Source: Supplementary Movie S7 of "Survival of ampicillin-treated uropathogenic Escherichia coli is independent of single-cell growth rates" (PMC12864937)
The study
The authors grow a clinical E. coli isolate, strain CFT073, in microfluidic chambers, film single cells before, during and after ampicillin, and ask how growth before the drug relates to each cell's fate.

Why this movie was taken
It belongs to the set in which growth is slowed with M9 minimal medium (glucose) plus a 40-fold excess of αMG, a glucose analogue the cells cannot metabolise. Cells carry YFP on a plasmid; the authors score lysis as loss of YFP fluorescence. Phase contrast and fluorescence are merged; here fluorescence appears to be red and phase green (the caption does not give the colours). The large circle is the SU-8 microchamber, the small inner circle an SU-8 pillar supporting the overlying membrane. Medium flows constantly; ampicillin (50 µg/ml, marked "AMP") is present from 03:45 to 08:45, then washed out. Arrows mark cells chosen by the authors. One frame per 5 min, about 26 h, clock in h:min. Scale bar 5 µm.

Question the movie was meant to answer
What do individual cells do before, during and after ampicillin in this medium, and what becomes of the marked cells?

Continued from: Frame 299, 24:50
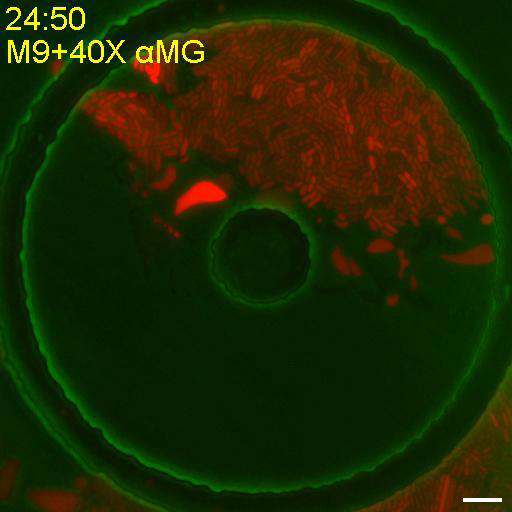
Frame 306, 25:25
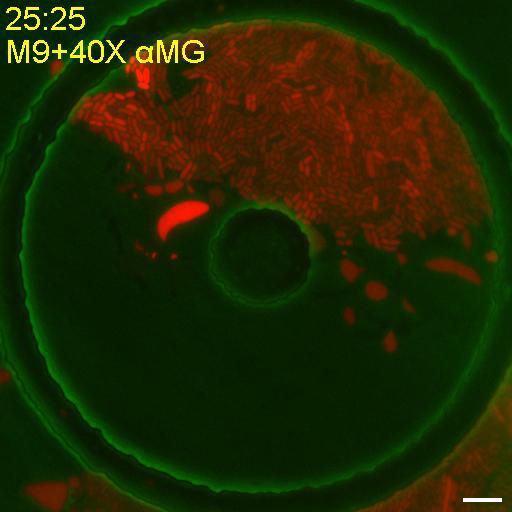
Wall-damaged cells continue to drift and reshape, and two come apart without becoming rods. The crescent beside the left-hand bundle narrows at its middle and is two rounded YFP lobes from about 25:10, nearly or fully separate. On the right, the thinned strand breaks by 25:00, leaving a small stub near the sheet and a larger piece that drifts away. Pinching with YFP kept in the parts fits L-form-like scission, though tension from flow could do the same, and no part is shown to be viable. Nearby, a small body that had slid alongside a notched spindle parts from it again; these were neighbours rather than the halves of one cell.

The intensely YFP-bright cell moves about 3 µm away from the advancing rods and fills out from a teardrop into a smooth banana shape of similar length, again suggesting redistribution more than growth. Its old beads spread apart without clear growth. The right-hand wall spindle pulls free as a curved sausage.

Rods now crowd the pillar's rim and have largely closed the gap to the bundle. At the top wall, parallel YFP-bright rods emerge, probably from the YFP-bright oval that kept its shape through the drug.

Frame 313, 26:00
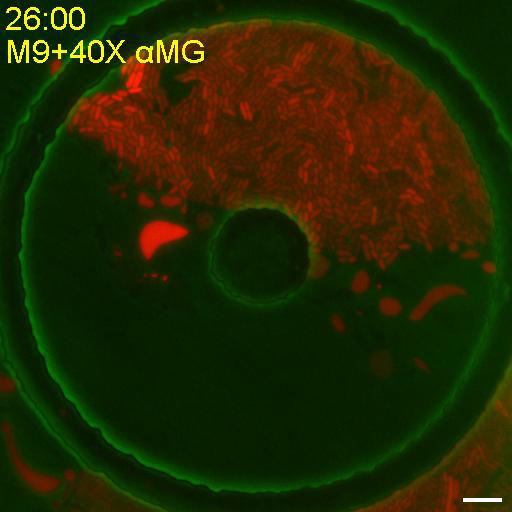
Surviving rods are still refilling the chamber, while wall-damaged cells remain soft and one more may have failed. The rod front beside the pillar advances by roughly 2 µm in 35 minutes, ahead of displaced swollen cells, though a dark pocket near the top wall persists, so packing is uneven.

The intensely YFP-bright cell changes gradually from a banana shape to a shorter claw, its contents gathering at the end away from the pillar. YFP remains strong, favouring redistribution over growth or lysis. The two lobes beside the bundle drift slightly apart, strengthening the case for completed scission, but neither re-forms a rod.

On the right, a compact body becomes a wider, faint disc between 25:40 and 25:45. That speed fits inner-membrane rupture into a larger envelope, or a cap rolling face-on. The curved sausage swings and becomes wavy; outside the chamber, a triangular body stretches into a long crescent within about ten minutes, again too fast for growth.

Seventeen hours after washout, repopulation comes from rods. Both marked lineages are probably among them: the row cell through a rod that kept its shape, and the isolated cell through the left-hand bundle.

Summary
Each cell resists turgor with a peptidoglycan wall that ampicillin-sensitive synthases must keep extending. With αMG restricting sugar use, the chamber population roughly doubled between 00:00 and 03:05, so the cells were growing slowly rather than dormant. After ampicillin entered at 03:45, growth continued at about a three-hour doubling and most cells stayed rod-shaped for an hour, fitting damage that accumulates only as new wall is inserted. Cells became lobed from about 04:45, and by 06:40 few normal rods remained. Most still held YFP, with only a few losses seen, such as one between 07:45 and 07:50. In the authors' M9 movie without αMG (Movie S6), dark cells without YFP appear within about 75 minutes of the drug, and many more follow.

After washout at 08:45, the population split. At least three cells that had kept a rod or compact form in the drug divided again from about 11:35, two of them founding a wall sheet that at first doubled in under two hours. Near the left-hand wall, a fragment of a lobed cell drew out into a thread, divided around 12:30 and became a bundle of regular rods. By 26:00 rods filled much of the upper chamber. Other swollen cells stretched, shed pieces, disappeared or persisted without re-forming rods.

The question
Largely answered, with some doubt about lineage. Both marked cells elongated and divided before the drug. The row cell divided by 02:50; order and position suggest that one daughter stayed a narrow rod throughout ampicillin while the rod beside it became lobed, and that it founded the top of the wall sheet. The isolated cell's two daughters both lost their shape, at 05:45 and 06:15. The upper one, briefly hidden under the label, is probably the lobed cell whose fragment gave the left-hand bundle. The lower became a soft spindle that parted in two near 19:40, and its larger part vanished at 23:45–23:50. These readings agree with the caption's statement that the arrows mark growing cells that survive. So growth before the drug did not rule out survival, and sisters could differ in fate. Many unmarked cells also grew before the drug, lost their rods and never recovered, so growth here does not predict fate.

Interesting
First, there appear to be two routes to recovery: keeping a rod, or losing it and rebuilding it. E. coli L-forms return to rods after penicillin is removed when held in a narrow space (PMC7991099), so the low chamber may help. I am confident that the thread became rods, less so of its parent. Labelling new peptidoglycan and moving the label would test both. Soft cells also shed pieces, such as beads at 22:35, and a crescent became two lobes by 25:10; whether any of these can grow is unknown.

Second, swelling without mass lysis suggests unusual osmotic protection, perhaps from accumulated αMG phosphate or external αMG. The contrast with plain M9 supports an effect of αMG but cannot separate osmolarity from slower growth. Slowing growth to the same rate by another nutrient limit, with and without a non-transported osmolyte, or applying osmotic downshifts, would.

Third, crescents and half-moons may be cytoplasm pressed to one side of a larger, unlabelled envelope, like the vast periplasm seen in wall-less E. coli (PMC7991099). I hold this moderately: several appeared to roll, and one faint disc returned to a crescent, so not every disc is a ruptured cell. Outer-membrane and periplasmic markers with z-stacks would test it. If some discs are ruptured, scoring lysis by YFP loss would date death late.

